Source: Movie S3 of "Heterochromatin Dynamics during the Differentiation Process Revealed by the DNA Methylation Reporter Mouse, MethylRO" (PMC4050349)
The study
The authors made a knock-in reporter mouse, MethylRO, that expresses a red probe for methylated DNA (mCherry-MBD-NLS, the methyl-CpG-binding domain of human MBD1 with a nuclear localization signal) from the ROSA26 locus. They use it to follow DNA methylation and heterochromatin in living embryos, stem cells and tissues.

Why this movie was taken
It is part of the description of heterochromatin in preimplantation embryos. A living MethylRO embryo, at the two-cell stage when filming starts, also carries EGFP-CENP-C, an inner kinetochore protein that labels centromeres. Top left: transmitted-light image overlaid with the green and red channels. Top right: MBD probe alone, in grey. Bottom left: CENP-C alone, in grey. Bottom right: fluorescence merge, MBD red and CENP-C green. The printed clock (hours:minutes) runs from 00:00 to 15:45; with 190 frames this works out at about 5 min per frame. No scale bar is shown.

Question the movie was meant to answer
Where is the methylated-DNA probe signal in the nuclei relative to the centromeres, and how do the position and appearance of both signals behave over time?

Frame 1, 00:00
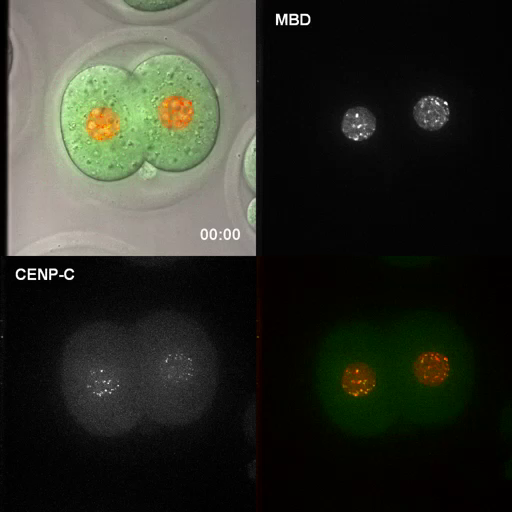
This living mouse embryo consists of two blastomeres inside a zona pellucida, with what is probably a polar body in the cleft between them. Each nucleus carries chromosomes whose centromeres sit near one end. From other work, CENP-C marks the inner kinetochore there, and the adjoining pericentromeric satellite DNA is rich in methylated CpG, which the MBD probe binds. In early embryos these satellites first wrap around nucleolar precursor bodies, then gather into compact chromocenters from the two-cell stage on. The movie asks whether methylated DNA stays beside the centromeres as this heterochromatin reorganizes and the cells divide.

Both blastomeres are now in interphase: the MBD probe is confined to round, sharply bounded nuclei, so their envelopes are probably intact, and no condensed chromosomes are seen. The probe forms bright foci and short strands over a dimmer nucleoplasmic signal, showing methylated DNA concentrated at certain sites but not only there. Smooth round bodies inside the nuclei are probably the nucleolar precursors. CENP-C forms many separate puncta, several lying on or beside MBD foci, as expected if those foci are pericentromeric, while its cytoplasmic haze is probably unbound protein. The sister nuclei differ in focus pattern, perhaps only because of their orientation or depth.

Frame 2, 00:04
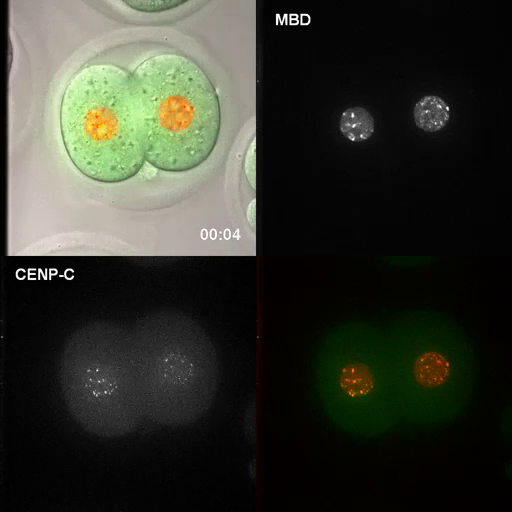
Both blastomeres stay in interphase over these four minutes. The MBD probe is still held inside round, sharply edged nuclei of unchanged size, with no sign of chromosome condensation.

In the nucleus of the blastomere farther from the neighbouring embryo, the MBD foci and CENP-C puncta sit in a slightly different arrangement, and the nucleus itself has moved a little. The sister nucleus changes less. Because the two markers shift broadly together and the number and brightness of foci look similar, the nucleus has probably turned or drifted slightly in the cytoplasm, carrying its chromatin with it. A small change in focal depth could add to this, since the nucleolar precursor bodies also look less distinct. One interval cannot separate these from local chromatin movement, so this is not evidence that heterochromatin is being remodelled. Several CENP-C puncta still lie on or next to MBD foci, which fits a stable pericentromeric association.

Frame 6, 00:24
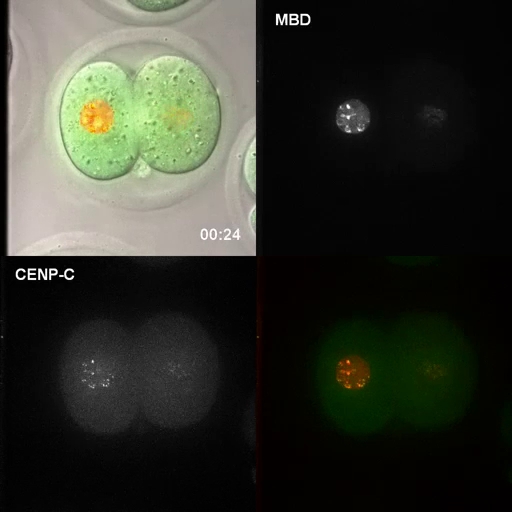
The blastomere nearer the neighbouring embryo enters mitosis, and its nuclear envelope breaks down between 00:19 and 00:24. At 00:14 its nucleus still has distinct MBD foci. By 00:19 these give way to a fine, thread-like texture inside a still sharp nuclear edge, probably condensing prophase chromosomes. At 00:24 the edge is gone, and the MBD probe remains only as a dim, irregular cluster with a faint haze across the cytoplasm. CENP-C puncta persist within that cluster, so this is not simply loss of focus. The NLS probably can no longer concentrate the probe once the envelope opens, so dilution lowers its binding to DNA; weaker binding to mitotic chromatin could add to this. The dimming therefore does not show loss of DNA methylation.

The sister stays in interphase, with a sharply bounded nucleus and stable MBD foci next to CENP-C. The nuclear differences I first attributed to orientation or depth may partly reflect this cell-cycle asynchrony.

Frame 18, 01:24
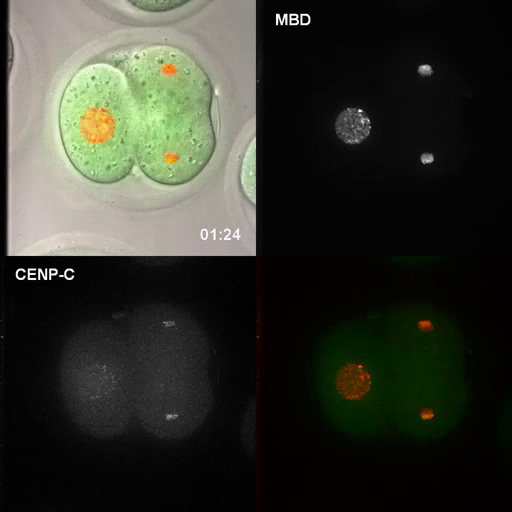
The blastomere that entered mitosis has now segregated its chromosomes and begun cytokinesis. After about 30 minutes of dim, poorly defined signal, its chromosomes form a thin metaphase plate by 00:54–01:04. The sister sets are just separating at 01:14, and ten minutes later they lie near opposite poles of an elongated cell whose cortex is furrowing at the equator, probably by actomyosin contraction.

CENP-C forms a narrow band on the poleward side of each set, as expected if kinetochore microtubules pull centromeres ahead of the trailing arms. The MBD probe covers the whole compact mass and brightens sharply between 01:14 and 01:24. This rapid recovery supports the view that the earlier dimming was not methylation loss; mitotic exit probably restores probe binding, helped by chromatin compaction and perhaps early envelope reassembly.

In the sister, the large MBD foci give way by 01:24 to a fine granular texture inside a still sharp nuclear edge. Its partner looked similar just before envelope breakdown, so it is probably in prophase, about an hour behind.

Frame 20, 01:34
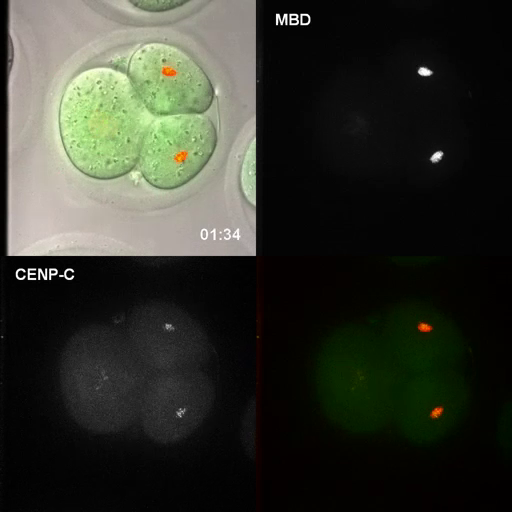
The second blastomere now enters mitosis, confirming the prophase reading and putting its envelope breakdown about 65 minutes behind its partner's. By 01:29 its MBD signal has dropped abruptly to faint threads that still trace the nuclear outline, probably condensed chromosomes just released from the envelope. By 01:34 only a dim haze remains, while CENP-C puncta persist and draw into a smaller cluster, perhaps as the spindle starts to gather the chromosomes.

The partner's furrow closes in about five minutes, leaving two daughter cells, although a midbody bridge could still connect them. Their chromatin is compact and its MBD signal keeps brightening, while CENP-C changes from a poleward band to a clump of puncta within each mass, as expected if spindle tension is relaxing in telophase.

Opposite MBD changes in one embryo argue against bleaching or illumination drift: probe retention follows each cell's mitotic state, probably through envelope integrity and binding to chromatin.

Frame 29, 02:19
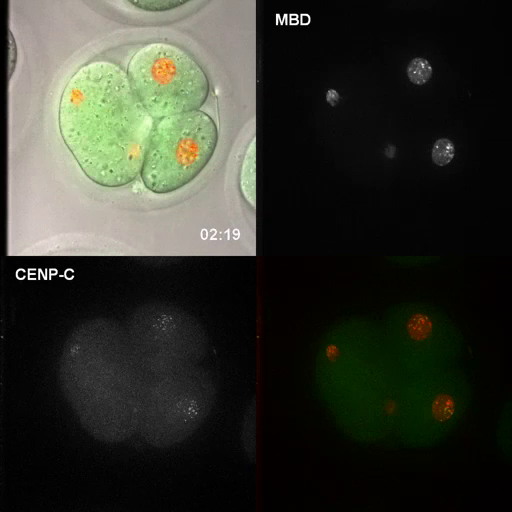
The two daughters of the first division rebuild interphase nuclei while the second blastomere completes metaphase and separates its chromosomes. In the daughters, the compact masses begin to loosen by 01:39–01:44, form small round nuclei by about 01:54 and keep swelling, to more than twice their compact area by 02:19, probably through chromatin decondensation and import across new envelopes. The MBD probe looks dimmer as it spreads, but its summed signal in this plane rises, so the dimming is dilution and does not imply demethylation. The probe then resolves into many foci over a nucleoplasmic background. CENP-C separates into scattered puncta, several on or beside MBD foci, so methylated heterochromatin keeps or quickly regains its place near centromeres after division.

The second blastomere aligns a faint plate by 01:59–02:04. The plate has broadened by 02:09, perhaps at anaphase onset; two sets are apart at 02:14, about 45 minutes after envelope breakdown, and far apart by 02:19 in an elongated cell without a deep furrow. MBD again brightens at mitotic exit, repeating its partner's sequence and strengthening the link to cell-cycle state. The fainter set, with little visible CENP-C, is probably at a different focal depth.

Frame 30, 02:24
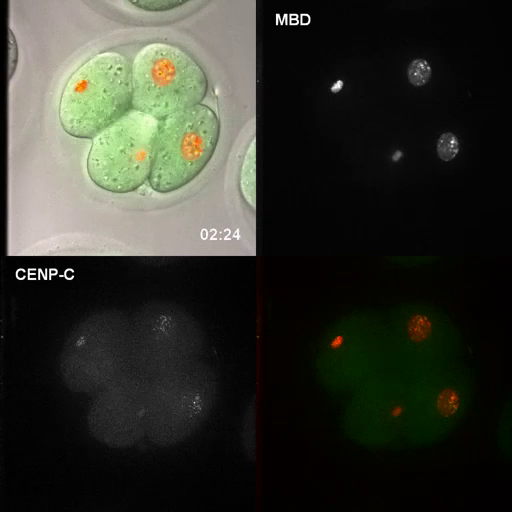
The second blastomere cleaves, bringing the embryo to four cells. It was elongated but barely furrowed at 02:19. By 02:24 a boundary crosses its full width in this plane, probably because an actomyosin ring has constricted between the separated chromosome sets, although a midbody bridge could remain. This follows its partner's cleavage by roughly an hour, so the second blastomere has kept the lag with which it entered mitosis.

Both new chromatin masses become smaller and more sharply defined, and their MBD signal brightens, most clearly in the outer daughter. Denser packing and renewed probe binding probably both contribute, repeating what its partner did at mitotic exit. CENP-C forms a small clump of puncta within that mass; in the other, still dim and probably out of focus, it is barely detectable.

In the older daughters, MBD foci and CENP-C puncta remain distributed through round nuclei. Pale rounded areas among the MBD signal are probably re-forming nucleolar precursor bodies.

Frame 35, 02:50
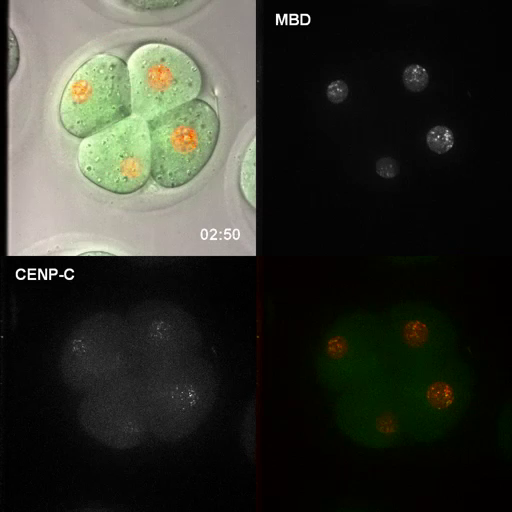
The younger pair of daughters rebuilds interphase nuclei, so all four cells are now in interphase. Their chromatin stays compact through 02:29, begins to loosen by 02:34 and fills small round nuclei by 02:39, which keep swelling to 02:50, probably through decondensation and import across new envelopes. As in the older pair, the MBD probe dims as it spreads, then resolves into foci over a nucleoplasmic background, so this is a repeatable step of mitotic exit. CENP-C opens from a clump into scattered puncta, some beside MBD foci. The inner daughter, where CENP-C was barely detectable, now shows faint puncta; its signals remain weaker, probably because of depth.

The older nuclei remain larger, and the one that was oval has become round, with bright MBD foci and CENP-C puncta retained. The blastomeres also settle against each other as the notch between the younger daughters closes, probably as cortical tension relaxes and adhesion spreads after cytokinesis; their outlines remain distinct, so this is not compaction.

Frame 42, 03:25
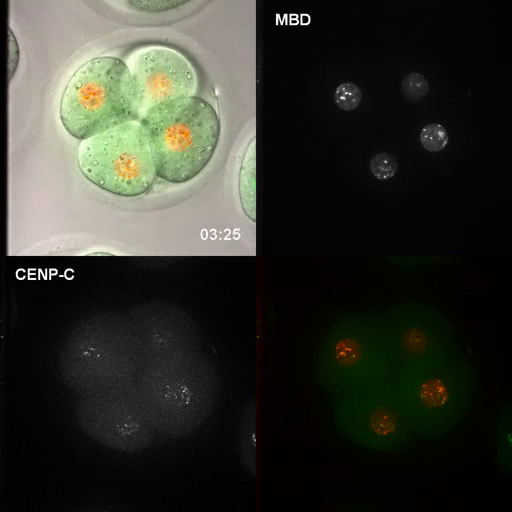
The younger daughters continue building interphase nuclei, which now nearly match the older ones in size. Their nuclei also move from near the cell edge toward the cell middle, probably centred by the cytoskeleton after division. In the outer younger daughter, many small MBD foci give way to fewer, larger ones beside pale rounded areas, probably nucleolar precursor bodies, and CENP-C puncta lie close to them. Pericentromeric heterochromatin may be clustering there, though nuclear rotation could contribute.

The other younger daughter gains MBD and CENP-C signal together, while the older daughter across the embryo from it gradually loses both. That older cell is also increasingly overlapped by its sister. Because both markers change together and in opposite directions in the two cells, the blastomeres are probably shifting or tilting in depth; neither methylation nor centromere loss is needed to explain this. The remaining older nucleus stays large and in interphase, with bright MBD foci and nearby CENP-C puncta.

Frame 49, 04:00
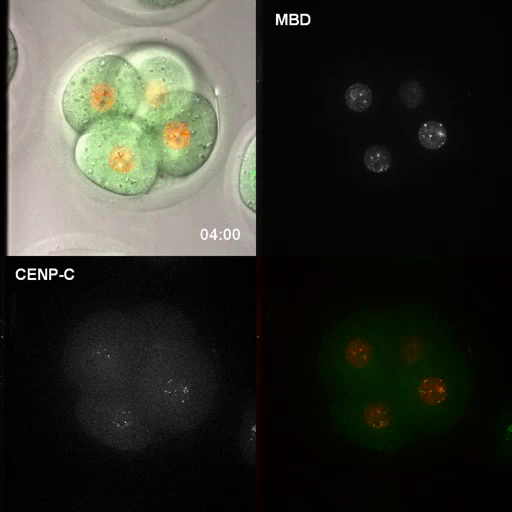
The four blastomeres stay in interphase while repacking, with the two older sisters and the outer younger daughter overlapping more in projection. The cells are probably sliding toward a more three-dimensional, tetrahedron-like arrangement, common at the four-cell stage, driven by adhesion and cortical tension within the zona. The outer younger nucleus shifts gradually toward the embryo's middle. The overlapped older nucleus fades further in MBD, becomes blurred and loses visible CENP-C puncta, while its sister keeps both markers, supporting movement out of focus over demethylation.

In the outer younger nucleus, the large MBD foci give way to smaller, scattered ones mostly within 10–20 minutes, and CENP-C puncta become fewer and dimmer over the same minutes. A joint, abrupt loss of both markers fits the nucleus rotating or shifting in depth better than chromatin remodelling, and it weakens my suggestion of lasting heterochromatin clustering there. The two nuclei still in good focus retain compact MBD foci near CENP-C, so pericentromeric methylated heterochromatin persists while the cells rearrange.

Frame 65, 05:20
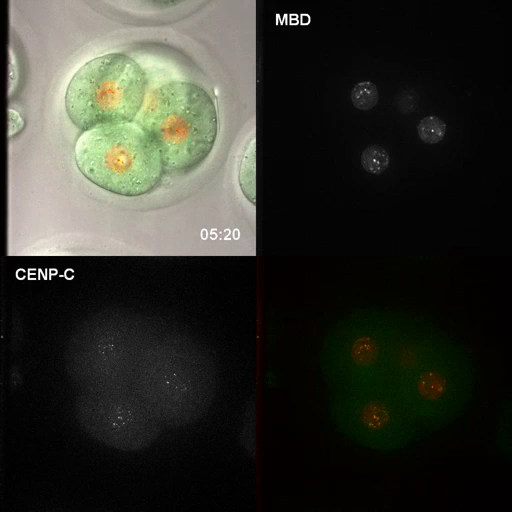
The four cells remain in interphase and keep settling toward a tetrahedron-like packing, probably through adhesion and cortical tension. The overlapped older blastomere slips further behind its sister and the outer younger cell, leaving three cells dominating the view. Its nucleus shifts toward the embryo's middle and its MBD signal gradually fades to a blur without detectable CENP-C puncta, again favouring depth over demethylation.

The other three nuclei stay round, sharply bounded and similar in size, with no sign of chromosome condensation. The outer younger nucleus regains bright, grouped MBD foci and more CENP-C puncta, while the older nucleus still in focus loses some of both. This reversal favours nuclear rotation or depth over progressive heterochromatin remodelling. The remaining younger nucleus shows bright central MBD foci and more CENP-C puncta; local chromocenter clustering is possible, but a single plane cannot establish it. In all three, several CENP-C puncta still lie on or beside MBD foci, so their association persists as their arrangement changes.

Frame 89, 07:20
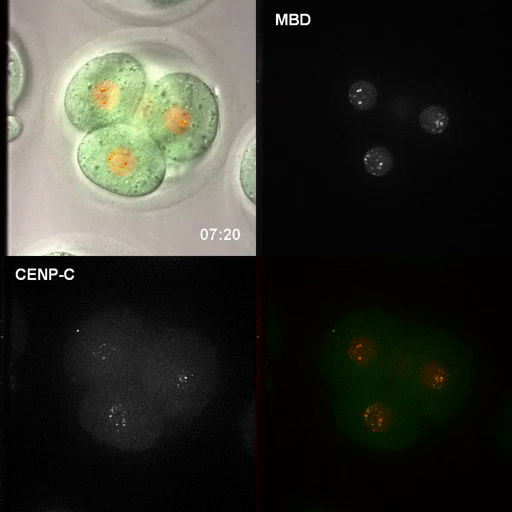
The four blastomeres remain in a long interphase, and in the three nuclei still in focus methylated foci and centromeres keep coming and going together, as whole chromocenters. In the older one, a compact cluster of MBD foci and CENP-C puncta appears on its outward-facing side between 05:50 and 06:00 and stays to 07:20. Both markers rise together within ten minutes, at a place where a similar cluster lay from 04:00 to about 04:45. Rotation or a depth shift that brings an existing chromocenter cluster back into view therefore explains this better than new clustering.

In the outer younger nucleus, grouped MBD foci give way to a few larger, compact ones, with CENP-C puncta beside them; CENP-C brightens and then slips back, so depth again contributes. In the other younger nucleus, a bright MBD focus persists throughout, CENP-C becomes clearer, and by 07:20 foci and puncta partly ring a paler area, probably a nucleolar precursor body.

These arrangements fit fixed four-cell embryos, in which compact satellite masses are surrounded by individual centromeres (PMC3517311), but a single plane cannot show foci fusing. The overlapped nucleus remains a dim blur, so its chromatin cannot be judged.

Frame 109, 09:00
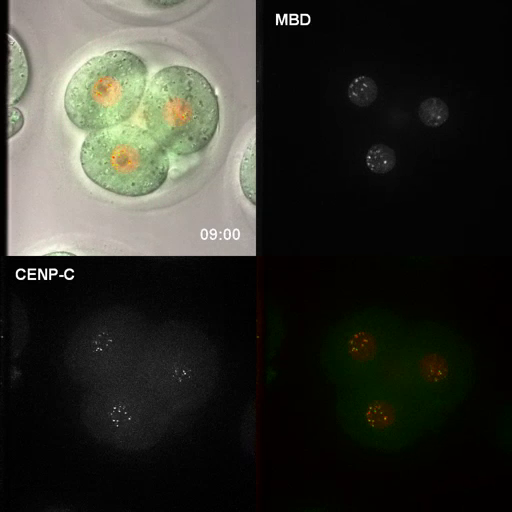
The embryo stays in four-cell interphase, and pericentromeric heterochromatin now shows most clearly around nucleolar precursor bodies. In the inner younger nucleus, MBD foci and CENP-C puncta increasingly outline a round, probe-poor body from about 08:10, and CENP-C forms a partial ring by 09:00. In the outer younger nucleus, a few large MBD foci persist until about 08:10–08:25, when CENP-C rings a similar body, then give way to smaller ones, with many CENP-C puncta visible beside them. Satellite DNA lies mostly at these bodies in fixed two-cell embryos (PMC3517311), so they may be anchoring it here, although rotation or depth could simply be exposing an existing ring.

In the older nucleus still in focus, the large MBD foci of the outward-facing cluster fade from about 07:50 and are mostly gone by 09:00, while CENP-C puncta there stay as crisp as before and spread along one side. Loss of one marker alone is hard to explain by rotation or depth; satellite chromatin is probably loosening, or binding less probe. Nuclear edges remain sharp, without signs of prophase, while the blastomeres shift slightly.

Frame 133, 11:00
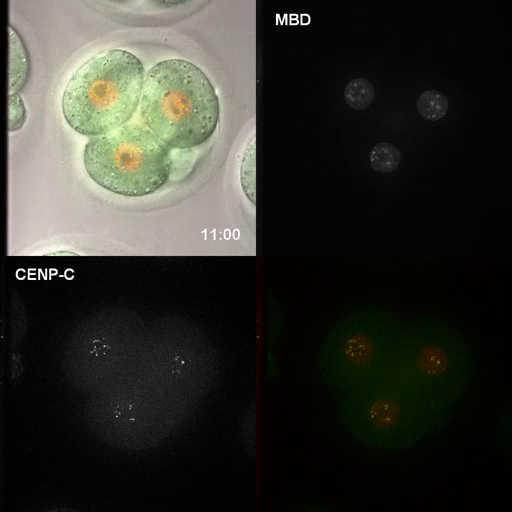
The three nuclei in focus each pass through a stage in which methylated foci fade while centromeres stay crisp, and they do so in their order of birth. In the older nucleus, MBD foci are weakest at about 09:40–10:00 and partly back by 11:00; in the outer younger one they almost vanish at about 10:20; in the inner younger one they are weakest at about 10:45, as its CENP-C ring opens into two groups flanking the nucleolar precursor body. CENP-C puncta remain sharp and the nucleoplasmic MBD level steady, so defocus or bleaching cannot explain it.

Each fade comes about eight hours after that cell was born, so it probably marks replication of the satellite DNA. In another embryo of this study, filmed with the replication marker PCNA, MBD foci weaken as bright PCNA foci form on them six to eight hours after division, and in mouse embryonic stem cells this DNA replicates in mid S phase (PMC12549960). Loosened or newly copied, half-methylated DNA might hold less probe; that is a guess, and net demethylation is not needed.

The cells also shift, progressively exposing a pale body in the cleft, either the hidden fourth blastomere or the polar body.

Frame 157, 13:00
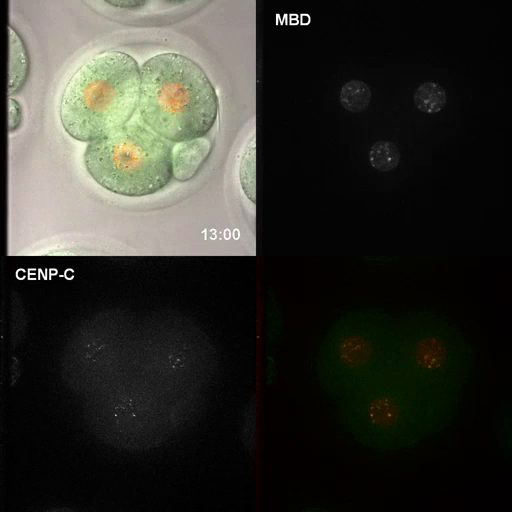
The three blastomeres in focus remain in interphase, and methylated heterochromatin regains prominence in all of them, most in two. MBD foci strengthen gradually from about 11:00; by 12:00–12:30 the nucleus nearest the pale body again has bright, compact foci around its nucleolar precursor body, with CENP-C puncta on or beside them, and the upper nucleus on the same side also has distinct foci. The earlier fading was therefore not a lasting loss of methylated foci. If it marked replication, satellite chromatin has probably recompacted and its probe sites recovered.

From about 12:25, CENP-C puncta dim in all three nuclei, and in the third one the nucleolar precursor body blurs by 13:00. Because the dimming is shared, depth alone is a weak explanation. CENP-C also dimmed in both two-cell nuclei before their envelopes broke down, so these cells may be nearing mitosis, about 11 hours after the older pair formed. Their nuclear edges are still sharp, but a prophase nucleus had a sharp edge at 01:24 too.

The upper blastomeres draw together and the central gap disappears from view, probably through continued repacking. The pale body is now sharply outlined, small and without a detectable MBD-labelled nucleus, so it is more likely the polar body than the hidden blastomere.

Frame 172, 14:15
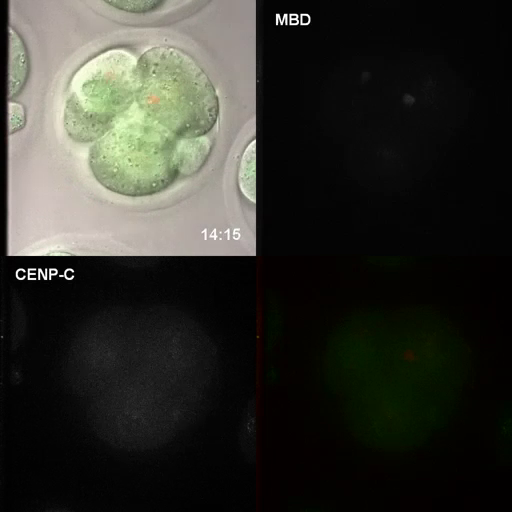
The three visible blastomeres enter mitosis, and the upper one farther from the polar body is the first of them to separate its chromosomes and cleave. Their nuclei retain MBD foci at 13:10. By 13:20 that first nucleus has turned finely grainy; by 13:25 both upper nuclei have lost most probe signal, one leaving grainy threads, while the lower nucleus stays sharply bounded and loses its signal by 13:40. This repeats the two-cell sequence, so the probe is probably dispersing after envelope breakdown. A few CENP-C puncta outlast it to about 13:30, then blur.

In the first cell, a dim mass at 14:05 becomes two compact MBD sets at 14:10: anaphase, about 45 minutes after it lost nuclear probe. By 14:15 a new internal boundary sharply reshapes the cell and only one dim set stays in the plane, so it probably cleaved at a tilt.

Also at 14:10 a third mass appears near the embryo's centre, close to where the hidden blastomere's blurred nucleus lay, and it brightens by 14:15. It is probably a chromosome set of that fourth cell at its own mitotic exit, seen beneath its neighbour. The upper cell beside the polar body and the lower cell still hold dim, unseparated chromosomes, so cells that lost probe together do not segregate together.

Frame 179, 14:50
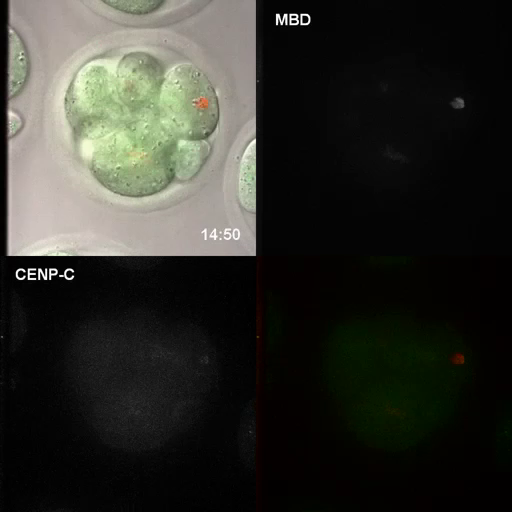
The upper blastomere next to the polar body completes metaphase, segregates its chromosomes and cleaves. From 14:25 to 14:35 its chromosomes form a faint, narrow plate, along which CENP-C lies as a faint line, so centromeres stay with the aligned chromosomes although single puncta are not resolved. The plate thickens at 14:40, has split into two sets moving apart by 14:45, and at 14:50 a boundary separates two daughter cells. Separation comes about 80 minutes after this cell lost nuclear probe, against 45 in its upper neighbour. The outer set brightens into a compact MBD mass with CENP-C puncta within it, repeating the probe's recovery at earlier mitotic exits. The inner set stays dim, probably because of depth.

The mass near the embryo's centre, probably from the hidden fourth blastomere, and the remaining set of the cleaved upper neighbour both fade by 14:25. Daughters sinking out of the plane would explain this, since neither ends as a visible nucleus before fading.

The lower blastomere gathers its dim chromosomes into a thin band, recognizable from about 14:30 and clearest at 14:45–14:50, probably a metaphase plate, in keeping with its later entry.

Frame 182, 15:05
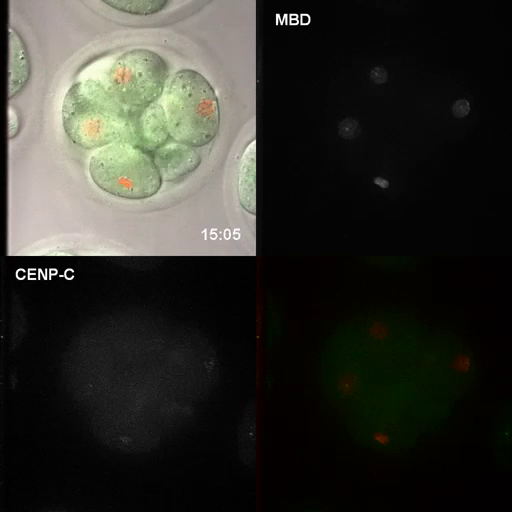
The lower blastomere enters anaphase and cleaves, confirming the metaphase reading at 14:50. Its thin plate has given way by 14:55, about 75 minutes after it lost nuclear probe, to two dim chromosome sets, one deeper in the embryo and one toward the zona. By 15:00–15:05 the outer set is a compact, bright MBD mass inside a smaller, separately outlined daughter, with CENP-C puncta within it. The inner set is lost from view, probably to depth. A small cell profile newly visible near the embryo's centre may be its daughter or one of the hidden blastomere's, but shows no clear nucleus.

The uppermost cell is the sister of the daughter beside the polar body: its MBD mass continues from the inner chromosome set of that division, and the pair fills their mother's place. Both rebuild nuclei nearly in step, compact at 14:55 and rounder and dimmer by 15:05, with a few CENP-C puncta in the one beside the polar body.

The nucleus that appears opposite the polar body side is already round and blurred at first. It lies close to one of the two sets that separated at 14:10, so it is probably that earlier division's daughter moving into focus. Cleavage timing therefore remains staggered, and methylated chromatin regains its probe each time mitosis ends.

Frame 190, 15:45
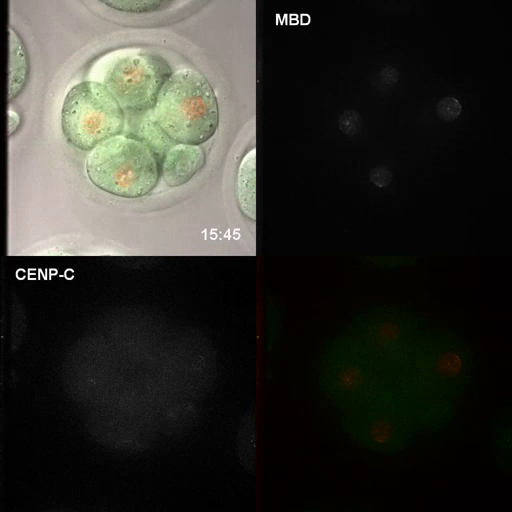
The last dividing blastomere's outer daughter rebuilds its interphase nucleus, repeating the earlier mitotic exits. Its compact MBD mass loosens by 15:10 and becomes a round nucleus by about 15:20, then resolves into foci over a dimmer nucleoplasmic signal. Decondensation and import across a new envelope probably spread both chromatin and probe, so this dimming again does not imply demethylation.

The daughter beside the polar body has a larger, rounder nucleus with clear MBD foci, which moves inward from the cell edge, probably through cytoskeletal centring. Its sister, the uppermost nucleus, also shifts inward but fades and blurs, probably with depth. All four visible nuclei are in interphase; the other two visible nuclei lack sisters in this plane and the hidden blastomere's daughters are not seen, so an eight-cell count cannot be confirmed. The central cell profile disappears by 15:20 as neighbours round and resettle, without compaction.

Faint CENP-C puncta lie along the MBD-rich rim of the nucleus beside the polar body and on the brightest MBD focus of the nucleus opposite, so pericentromeric foci appear to re-form beside centromeres again, but the puncta are too few to test this as well as after the first division.

